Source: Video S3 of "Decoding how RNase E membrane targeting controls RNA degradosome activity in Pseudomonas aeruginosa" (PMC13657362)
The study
RNase E is the core of the RNA degradosome, a complex that processes and degrades RNA. It carries a short amphipathic helix, the membrane-targeting sequence (MTS). The authors compare bacteria with full-length RNase E, RNase E lacking the MTS, and a chimera in which the MTS is replaced by the unrelated amphipathic helix of E. coli MinD (MinDα).

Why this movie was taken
It is one of three matching time-lapses, one per RNase E version; this one should be the MinDα chimera. Live, exponentially growing PAO1 cells lie on an agarose pad with dilute LB. Green is RNase E-MinDα fused to msfGFP, expressed from the native chromosomal locus; magenta is the membrane dye FM4-64. Both channels are merged in a single panel. Structured illumination microscopy (SIM), one frame every 5 s, 25 frames, printed clock 0 to 120 s. Scale bar 4 µm.

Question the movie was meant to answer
Where is the green RNase E signal in the cells, and does its pattern change or stay the same over two minutes?

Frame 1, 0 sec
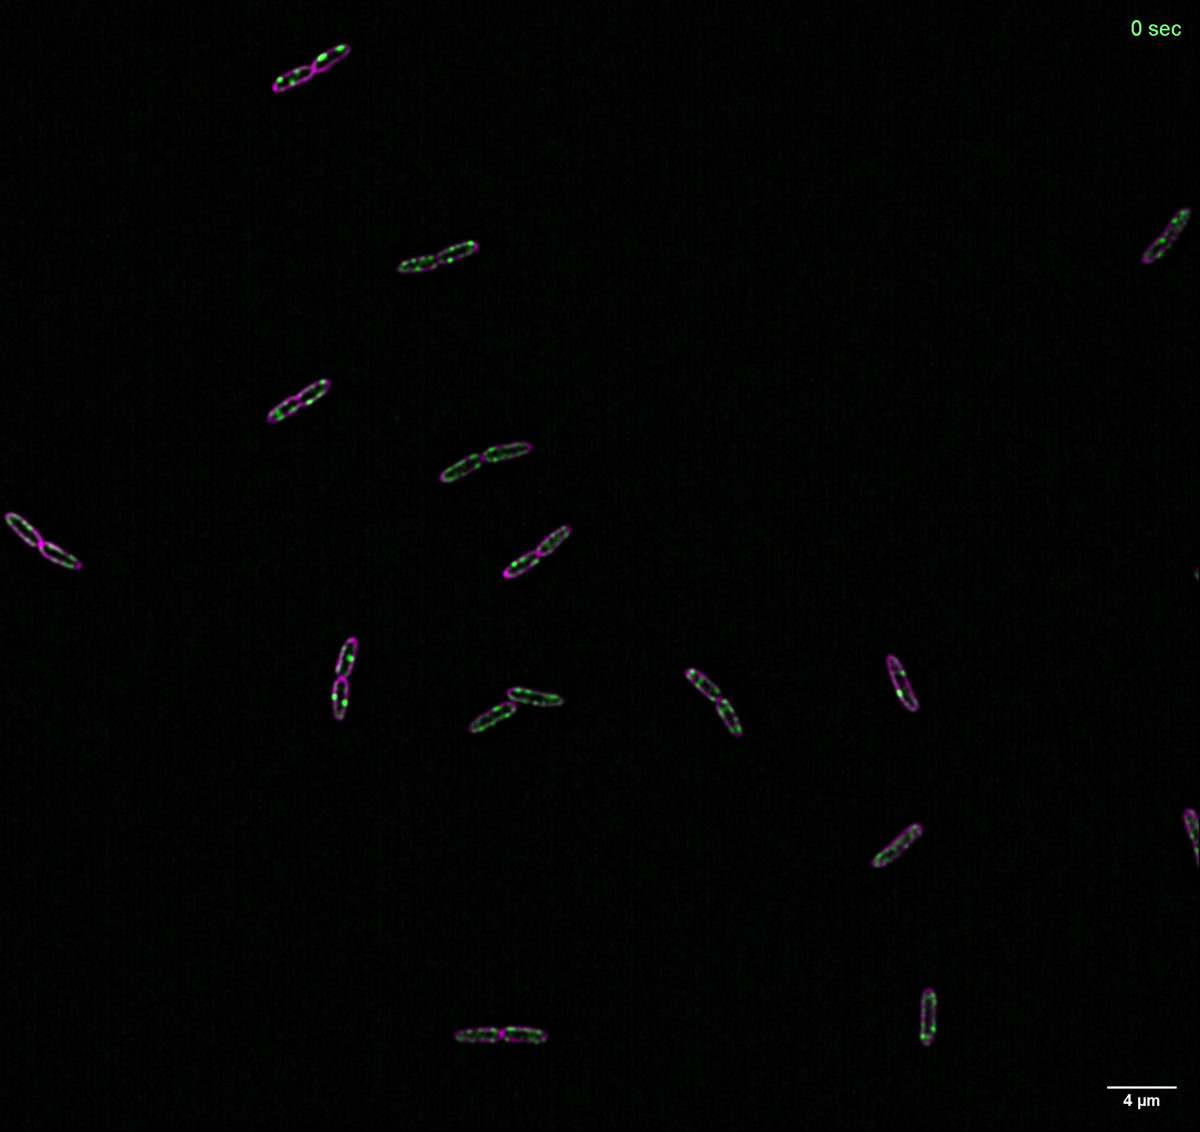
These *Pseudomonas aeruginosa* cells are degrading and processing RNA with RNase E, an endonuclease whose catalytic half forms tetramers and whose flexible C-terminal half, in bacteria studied so far, binds RNA and partner proteins to build the degradosome. Normally the MTS helix lies in the inner leaflet of the cytoplasmic membrane and holds the enzyme there, away from the nucleoid-filled interior. Here, if the file order is right, the MinD helix replaces it. That helix binds weakly by itself, but several copies on one RNase E tetramer could probably hold together. The swap asks whether any membrane anchor will support RNase E's arrangement, and the time-lapse asks whether that arrangement is stable.

At the start, RNase E-MinDα is mostly peripheral: msfGFP lines the inside of the FM4-64 outline as separate puncta, leaving the cell centre dim, so the foreign helix appears to bring the enzyme to the membrane. Cells differ, with some carrying one or two intense foci and others many faint ones, perhaps reflecting different degrees of clustering, although SIM reconstruction can exaggerate graininess. Most cells are paired, with FM4-64 strong at many constrictions or septa, consistent with active division. One frame cannot show whether the foci move or exchange molecules.

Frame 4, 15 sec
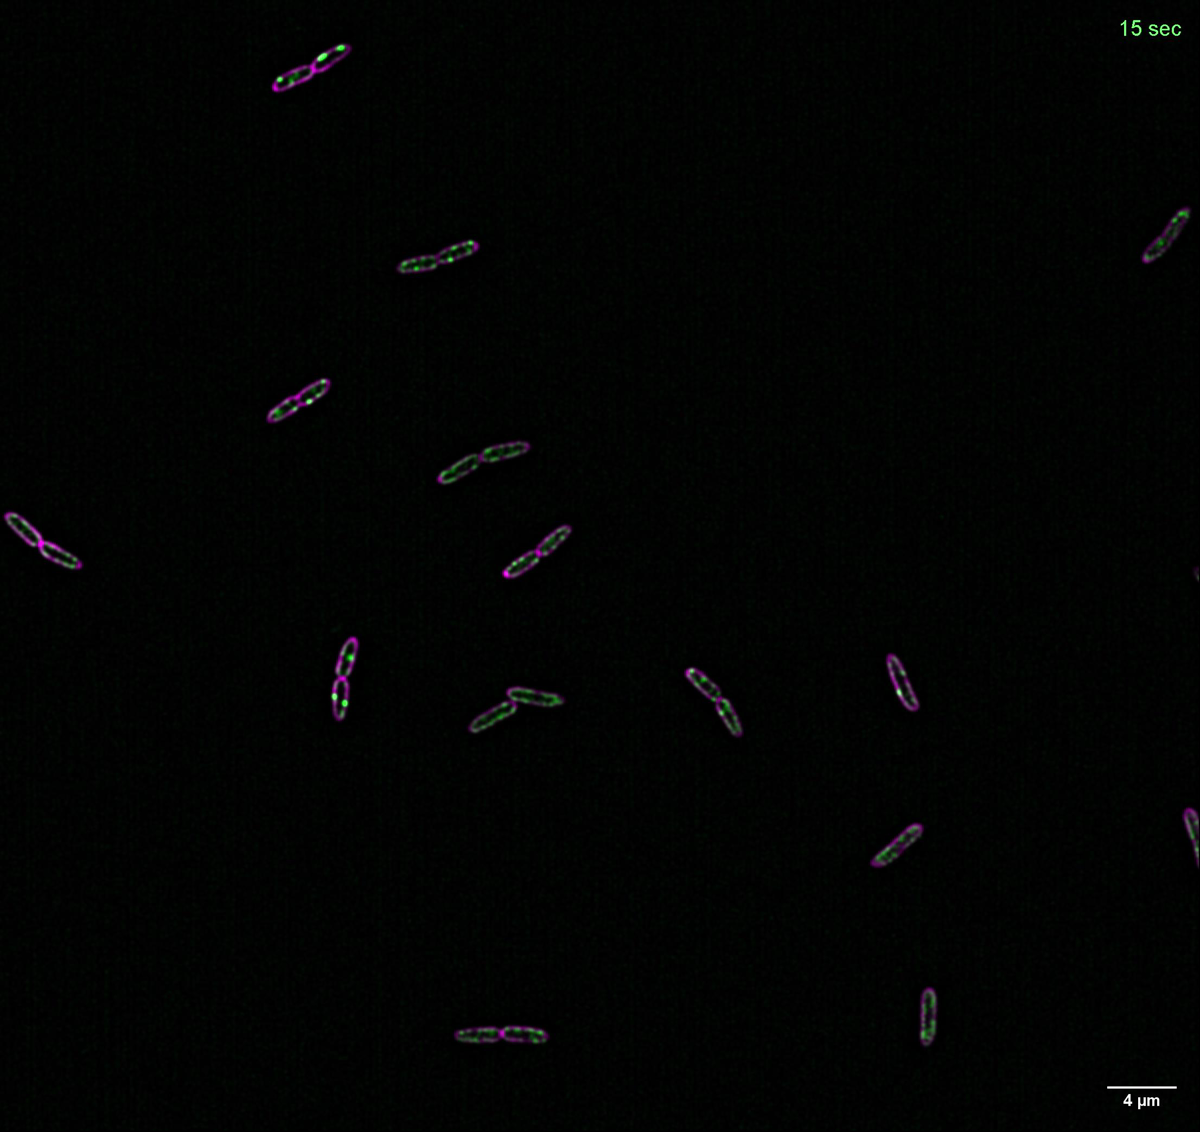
RNase E-MinDα stays at the membrane over these 15 s, but its clusters behave in two ways. Most of the strongest msfGFP foci hold their places: the pair with one focus in one half and two in the other keeps all three, and the large foci in the brightest pair also persist. In *E. coli*, single RNase E molecules, most of them at the membrane, diffuse at about 0.018 µm²/s [PMC12594526], enough to wander about 1 µm in this time, so these foci are much less mobile. They are probably large assemblies, perhaps held together by RNA and partner proteins, though molecules could still be exchanging within them. Brightness alone does not secure a cluster: in another dividing pair, a focus nearly as strong loses about a quarter of its peak.

Most cells carry only fainter puncta, and these rearrange along the edge: about 30% of the middling ones have no counterpart at the same site after 15 s. Noise alone fits poorly, because puncta equally bright in the companion movie with stationary foci almost all remain. Small clusters are probably forming, dispersing or sliding along the membrane, too fast for 5 s sampling to tell apart. No cell shows msfGFP filling its centre, so the foreign helix continues to hold most of the enzyme at the periphery.

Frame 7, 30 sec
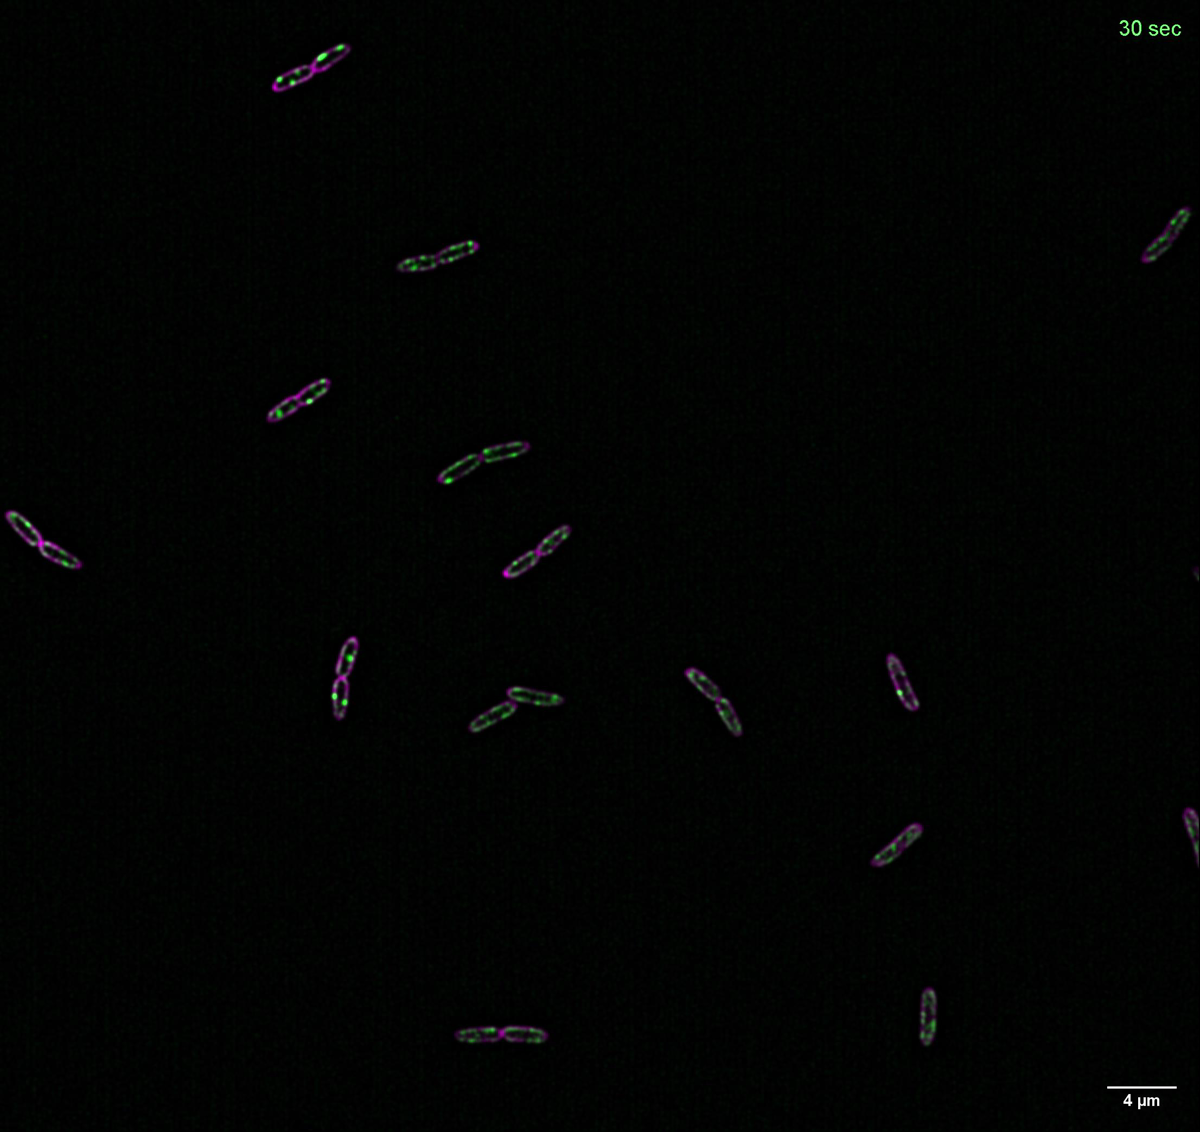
RNase E-MinDα keeps its largest clusters fixed for another 15 s. The three-focus pair retains all three foci, the brightest pair keeps its strongest ones, and one unpaired cell keeps a strong focus against one side. None moves by more than about 0.2 µm, whereas a single diffusing RNase E molecule could cover over 1 µm. They probably move slowly because they are large or tethered, perhaps through RNA; one weak helix would not explain it. Other clusters do not last: the unpaired cell's second, weaker focus on the opposite side fades to about half, and the dimming focus in another dividing pair has now lost about a third of its peak.

The enzyme also does not sweep from pole to pole. In *E. coli*, whole MinD oscillates within roughly a minute through its ATPase cycle and MinE. Only MinD's helix was transplanted, so it probably acts here as a passive anchor.

Fainter puncta still rearrange along the edge. One near the outer pole of a dim pair roughly doubles in brightness by 30 s, by local clustering or movement into focus.

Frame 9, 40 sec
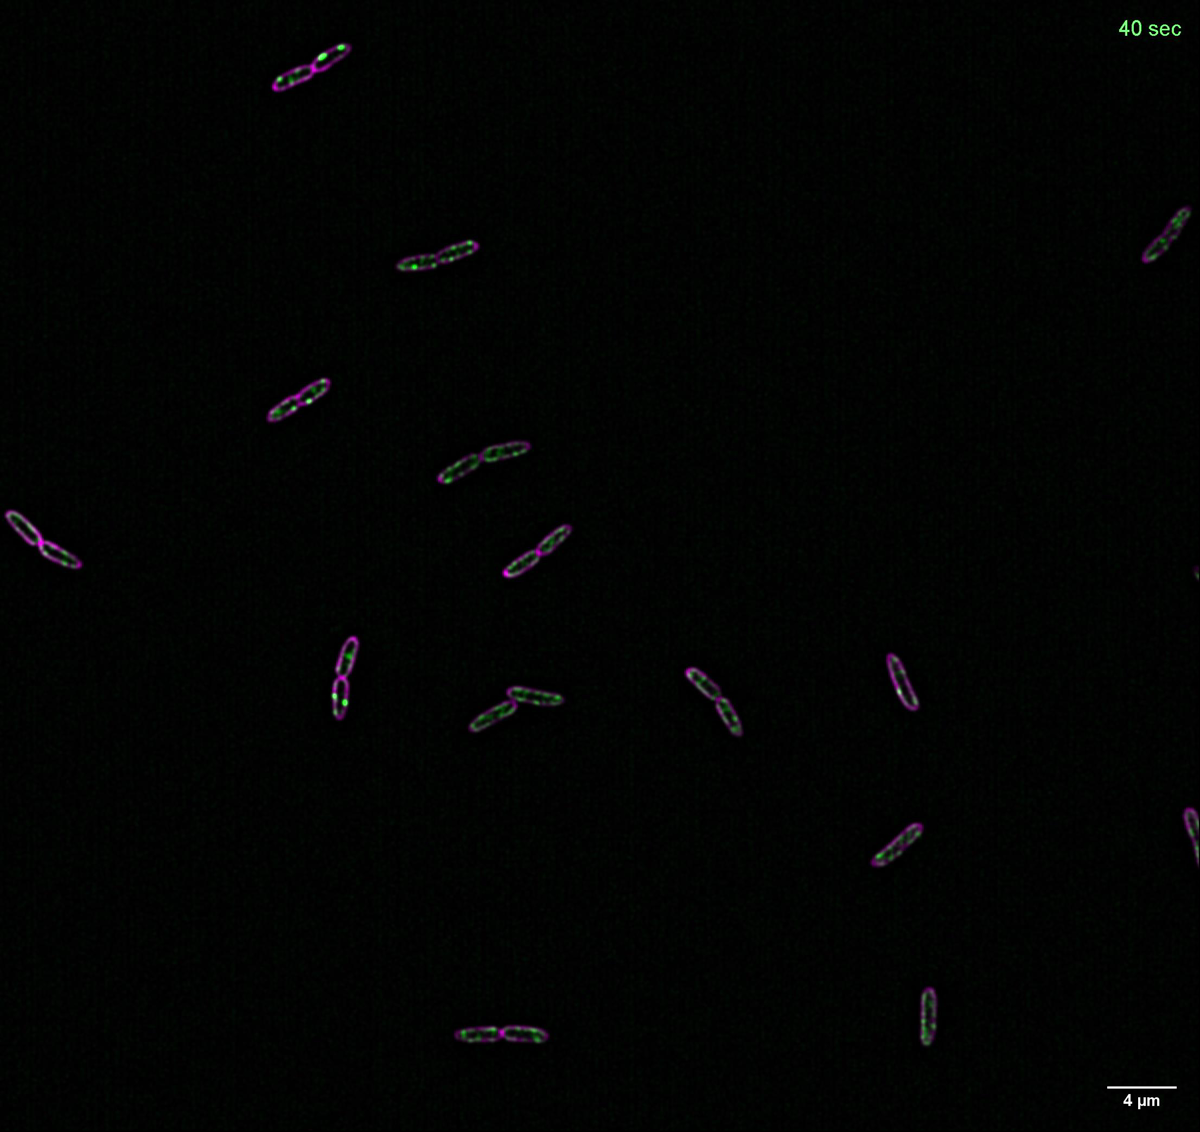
RNase E-MinDα clusters at fixed sites change brightness, but depth explains part of it. In the three-focus pair, the lone focus in one half dims by about a third over 10 s without moving, while the two in the other half stay bright. FM4-64 outlines sharpen over the same frames, so the focal plane is approaching mid-cell. The lone focus lies slightly inside the outline and is probably on the upper or lower membrane, where such a shift would dim it. A weaker focus in the brightest pair dims at 40 s in the same way, while that pair's large foci keep their places and strength.

Real turnover continues among smaller clusters. The polar punctum that peaked at 30 s has lost about a quarter of its signal but is still present. In a pair with many small puncta, one within a half strengthens steadily to 40 s. The focus that has been dimming in another dividing pair is now at about half its starting peak, a steady loss that does not follow the focus changes, so enzyme is probably leaving it or it is sliding around the cell. In *Caulobacter*, RNase E condensates dissolve as their RNA is degraded [PMC7757671]; whether that applies here is a guess. The remaining enzyme stays peripheral.

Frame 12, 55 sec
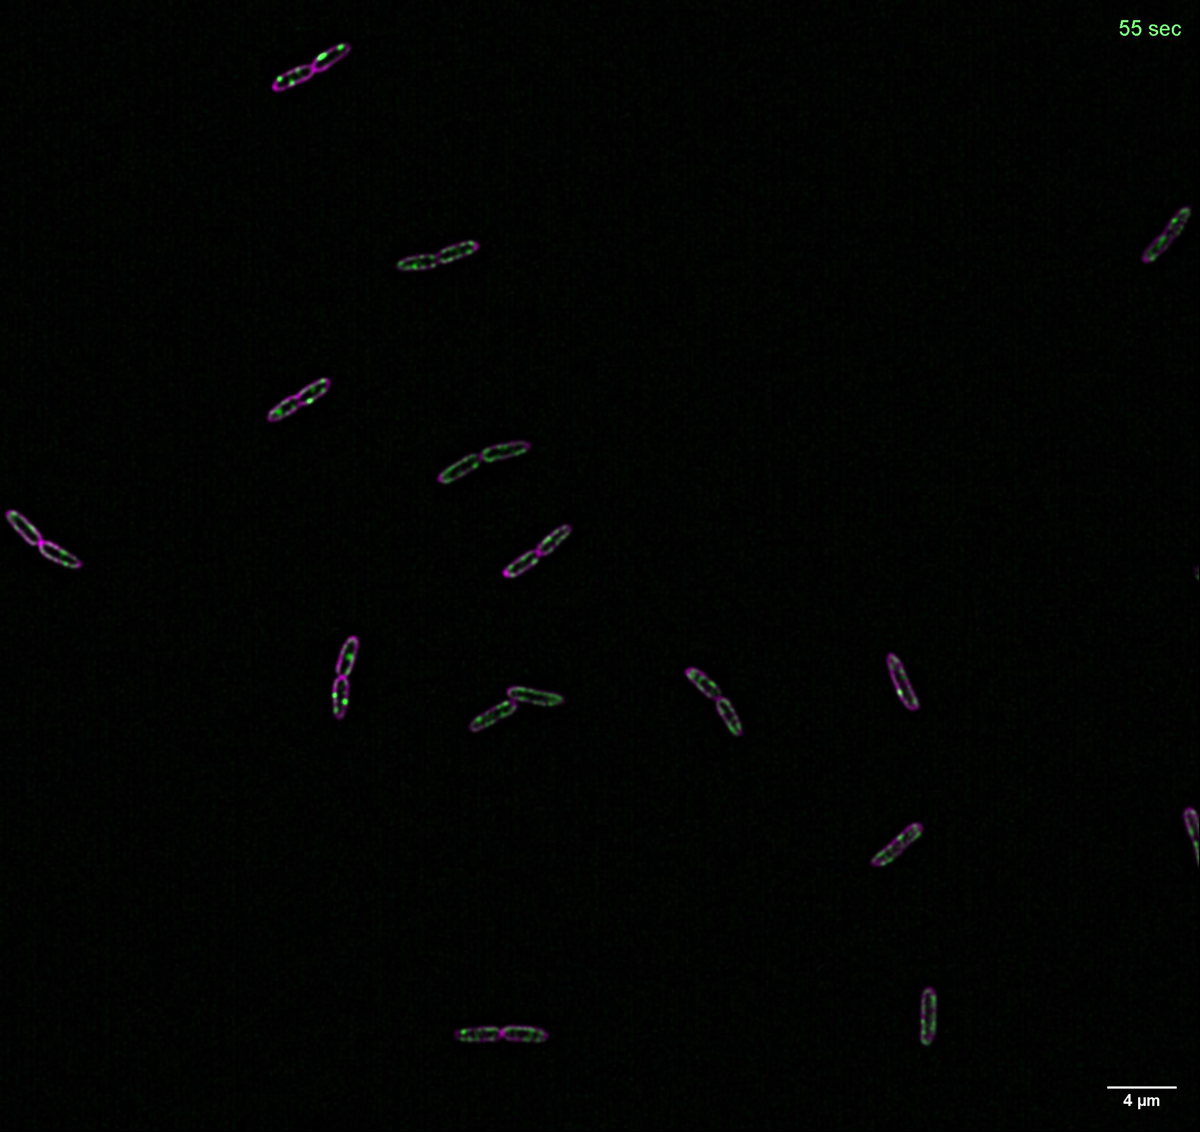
RNase E-MinDα keeps its strongest clusters in place while weaker ones turn over beside them. In the three-focus pair, the lone focus is brighter again at the same site, so its earlier dimming was not dissolution. The unpaired cell's strong focus has also persisted, and in the brightest pair the weaker half's side focus recovers at a site it has occupied since the start.

Other clusters really disappear. The once-strong focus that had been dimming in another dividing pair is no longer distinct from 45 s, after roughly 40 s of nearly continuous loss. The polar punctum in the dim pair is still strong at 45 s and merges into the background by 50 s, a lifetime of about 25 s. In the pair with a bright focus beside its constriction, the weaker focus across the constriction drops by half while the bright one does not change. Such local differences argue against a whole-cell change. They probably reflect small RNase E assemblies forming, dispersing or sliding around the membrane, whereas large ones are held, perhaps by RNA. The cell interiors remain dim, so this rearrangement happens mainly at the membrane.

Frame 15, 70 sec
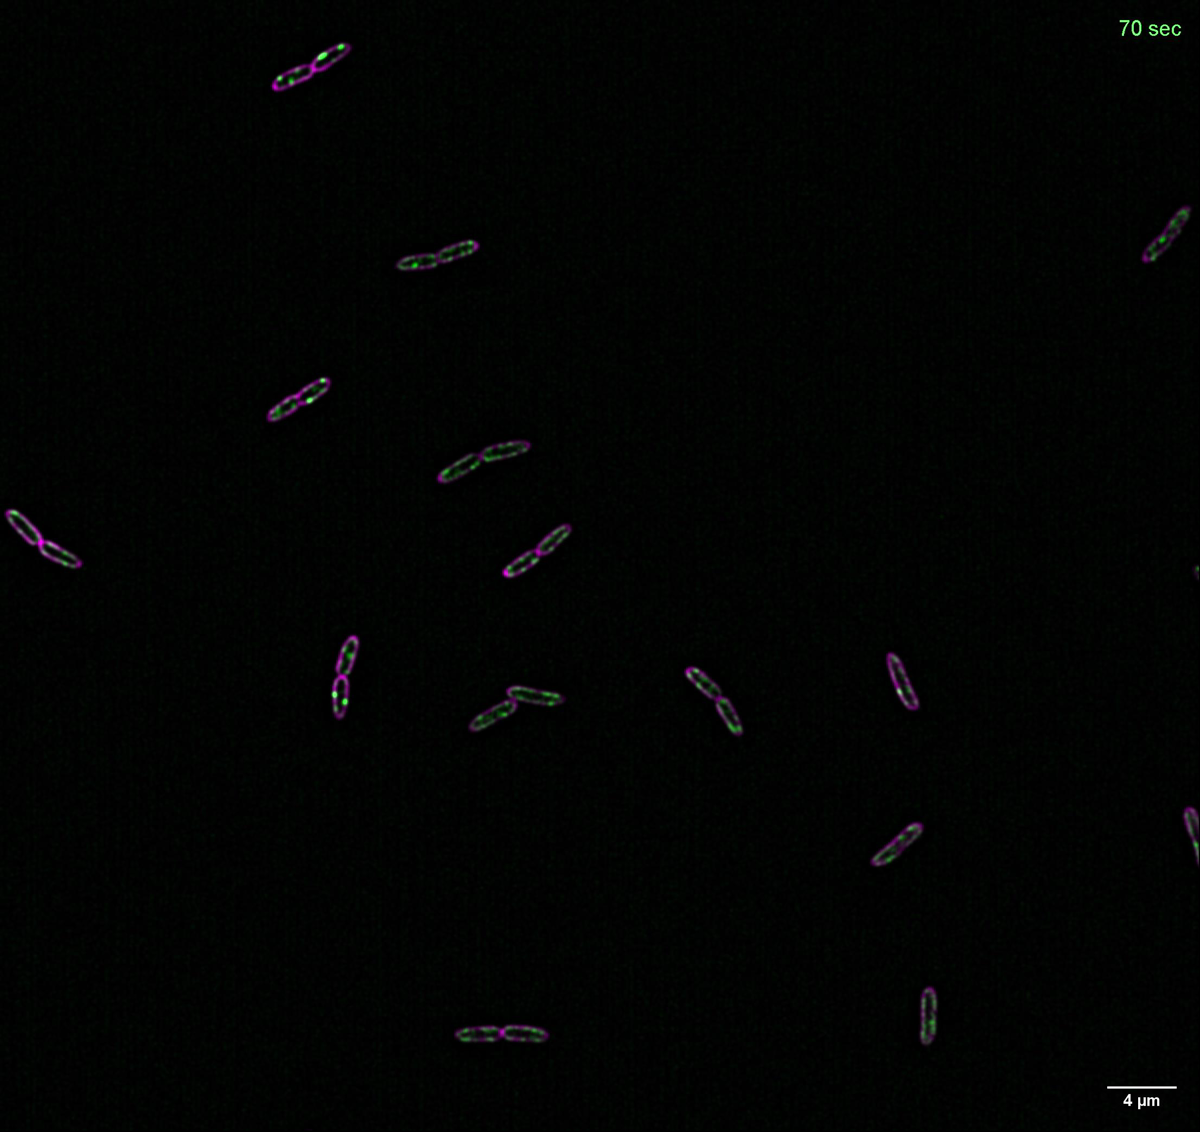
RNase E-MinDα keeps the same two-part behaviour past the movie's midpoint, with no cell-wide redistribution. The two strong foci in one half of the three-focus pair, the main foci of the brightest pair and the unpaired cell's focus all remain in place. Over 70 s, a single RNase E molecule diffusing at the *E. coli* rate could travel about 2.3 µm, most of a cell half. Staying within about 0.2 µm implies that these clusters move as units over 100 times more slowly, which strengthens the case for large or tethered assemblies but leaves exchange of molecules possible.

The lone focus in the three-focus pair's other half dims at 60 s, recovers at 65 s and dims again at 70 s, each time in step with sharper FM4-64 outlines, so it is probably a lasting cluster moving in and out of the focal plane. In a dimmer pair, msfGFP at one outer pole is modestly stronger at 65 to 70 s than at 55 to 60 s, probably through local clustering, while the opposite pole does not change much. Most cells, which lack strong foci, keep redrawing their fine pattern. Enzyme remains peripheral throughout, so the foreign helix appears to sustain anchoring while small clusters rearrange.

